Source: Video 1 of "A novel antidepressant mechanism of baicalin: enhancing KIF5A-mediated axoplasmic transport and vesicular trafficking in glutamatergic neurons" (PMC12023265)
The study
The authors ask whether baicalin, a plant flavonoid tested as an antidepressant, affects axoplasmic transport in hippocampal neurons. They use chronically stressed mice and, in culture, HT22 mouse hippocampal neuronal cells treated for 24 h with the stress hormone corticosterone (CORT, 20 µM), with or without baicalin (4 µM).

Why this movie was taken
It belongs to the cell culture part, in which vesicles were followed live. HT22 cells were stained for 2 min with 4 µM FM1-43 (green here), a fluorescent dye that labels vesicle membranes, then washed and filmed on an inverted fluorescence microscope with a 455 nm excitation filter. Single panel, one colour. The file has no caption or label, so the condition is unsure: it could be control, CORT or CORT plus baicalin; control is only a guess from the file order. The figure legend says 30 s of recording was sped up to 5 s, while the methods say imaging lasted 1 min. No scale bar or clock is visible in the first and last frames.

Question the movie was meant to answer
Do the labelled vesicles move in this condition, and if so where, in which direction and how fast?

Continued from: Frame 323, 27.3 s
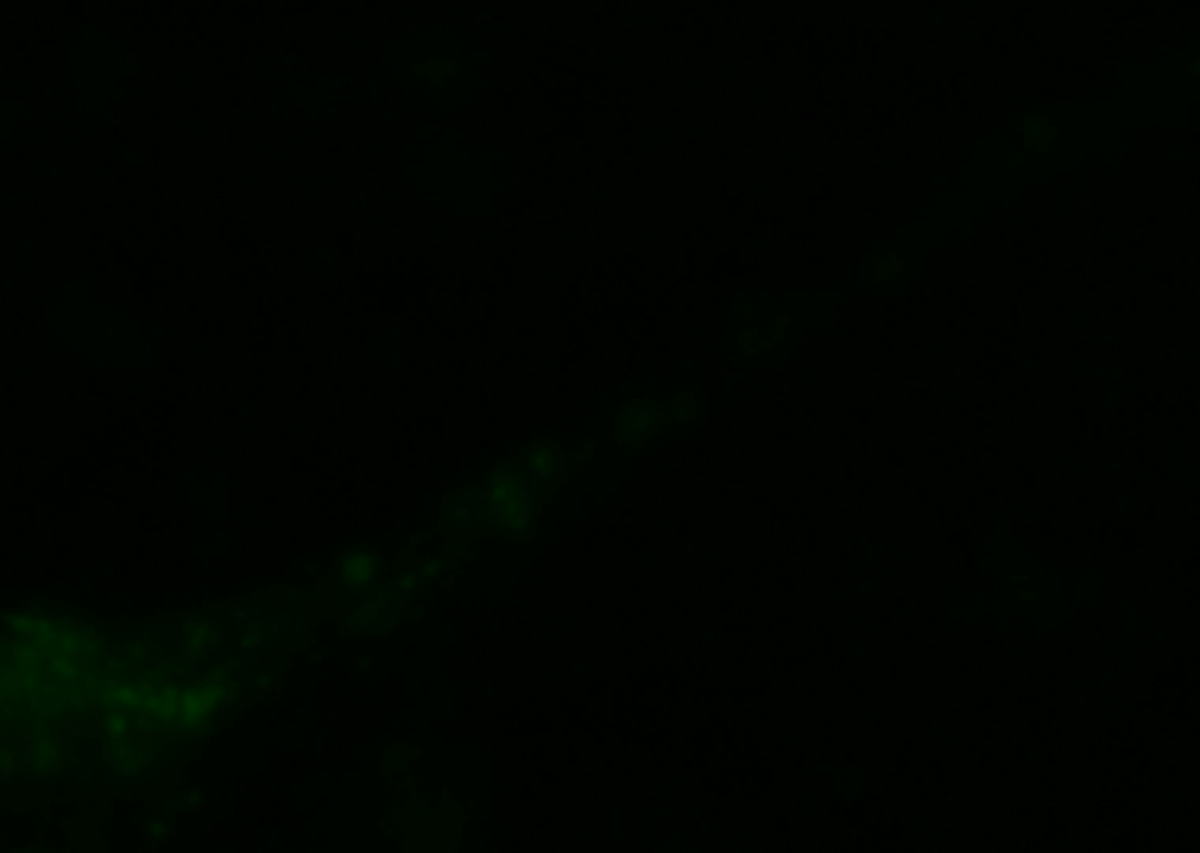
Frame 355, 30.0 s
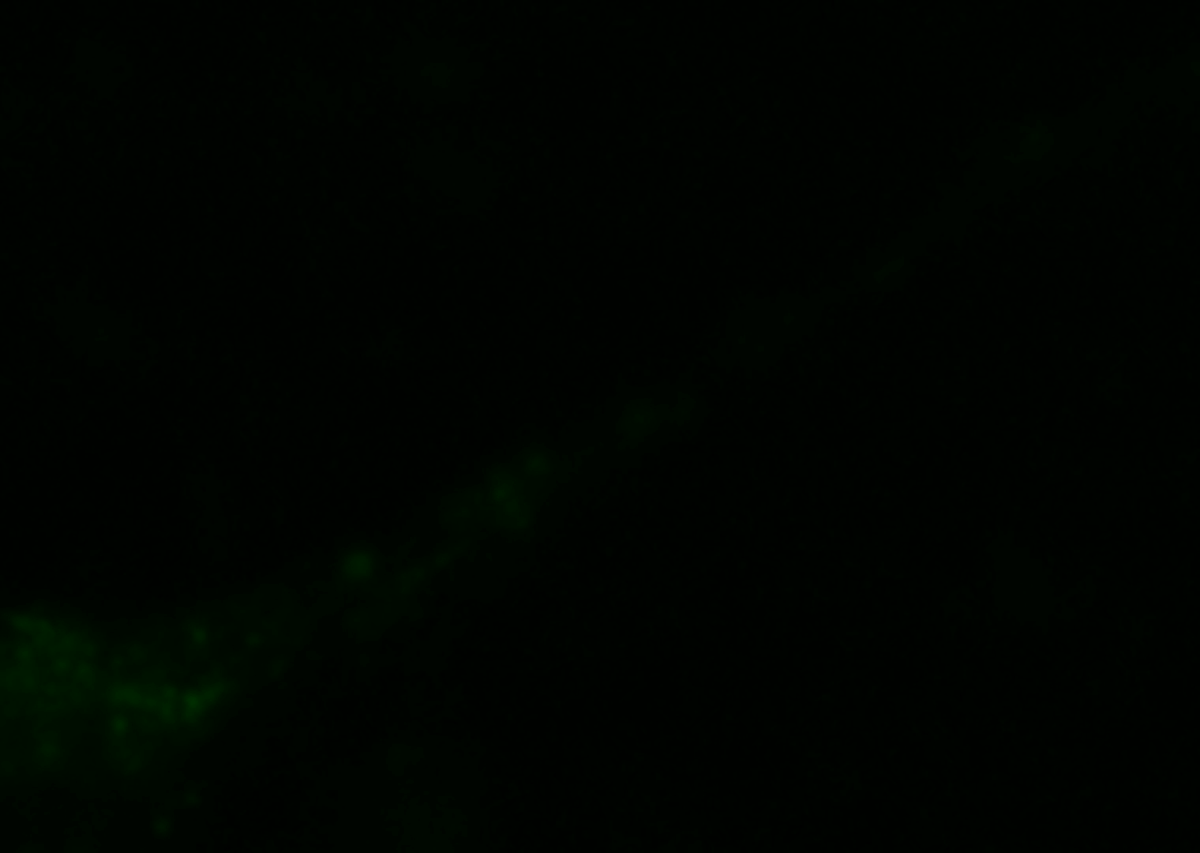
The train of vesicles beside the basal blob resumes its outward run: from about 28 s both of its spots move outward together by more than half the width of the blob, keeping roughly the same spacing as they blur into a faint streak. Repeated go-and-pause movement along one line fits intermittent motor engagement on a shared track. The constant spacing leaves a beaded tubule as likely as separate vesicles.

The basal blob stops creeping toward the soma and holds still, so its earlier movement was brief. At the neck, the vesicle that emerged from the soma keeps moving outward into the process, by nearly one blob width, while the main somatic pool keeps its arrangement. The outer punctum of the cluster slips slightly back toward the soma, and the distal carriers are too dim to judge.

Across the recording, this cell shows slow, intermittent, two-way traffic, with several clear outward runs, one clear somaward run and most cargo paused. Without a scale, known playback rate or labelled condition, it gives no absolute speed or treatment effect.

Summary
This HT22 cell internalised FM1-43-labelled membrane into a dense somatic pool and a sparse line of puncta, probably endosomes and recycling vesicles, along one axon-like process that runs out of the field. Motors on microtubules probably move this cargo, but neither is labelled, and recycling synaptic vesicles can also travel on actin (PMC7578807). From 0 to 7.7 s most vesicles paused or crept, but one at the far end overtook its stationary partner and reached the edge of the field. From about 8 to 15.7 s three carriers in the far half moved outward while fainter vesicles between them stayed parked; near the base one cluster member joined its partners and one punctum slipped back toward the soma. By 19.6 s the bright distal carrier had nearly stopped. From about 19 to 23.4 s a streak or vesicle train slid outward past a parked basal blob, a follower moved out behind it, and a small vesicle ran the opposite way, toward the soma. The streak nearly stopped by 27.3 s and resumed by 30.0 s. The blob crept briefly toward the soma around 25 to 28 s, and from about 25 s a vesicle left the edge of the soma for the process. Otherwise the somatic pool kept its arrangement. Gradual, widespread dimming fits bleaching and defocus, and gives no evidence of exocytosis; the paper's other two recordings dim to a similar degree.

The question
The movie answers this partly. Labelled vesicles do move: mostly outward and intermittently, with shorter movements toward the soma and much cargo parked. Independent transport is shown at the far end before 3.8 s, where one vesicle passes another, and again from 19.6 to 23.4 s, when outward and somaward cargo share one stretch beside a stationary blob. Parked vesicles among the moving carriers at 11.9 and 15.7 s make stretching of the process an unlikely main cause of the distal movement. After about 16 s the whole field, including debris on the dish, drifts slightly outward along the process, so the smallest late outward shifts do not count as transport; the runs above are several times larger or go the other way. Only relative distances can be given: the clear runs cover roughly one to three widths of the basal blob in a few seconds of file time. Absolute speed needs a scale and a certain playback rate, and microtubule polarity is unknown. Late distal steps are too dim to judge. One unlabelled cell cannot show an effect of corticosterone or baicalin.

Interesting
First, in the far half, moving carriers and parked vesicles are interleaved between 8 and 15.7 s, and the widening of the process behind the distal carrier stays put as the carrier leaves it. This suggests that each vesicle's own motor state decides whether it moves. I am fairly sure of the pattern, unsure of its cause. Co-imaging docked mitochondria and microtubules, with nocodazole or an actin inhibitor, would test it.

Second, the streak beside the basal blob advances, pauses and restarts along one line while alternating between beaded and continuous, and a somaward vesicle merges with its leading end at about 21 s. It could be a vesicle train on a shared track or a beaded tubular endosome, and the meeting could be fusion or simple overlap. I am fairly sure of the movements, unsure of the structure. Super-resolution imaging with Rab5, Rab7 or Rab11 markers, plus kinesin and dynein inhibition, would test it.

Third, the large basal blob stays parked, then creeps somaward as part of the neighbouring cluster edges outward. It might be a tethered late endosome released to dynein; my confidence is low because the movement is small. LysoTracker and acute dynein inhibition would test this.

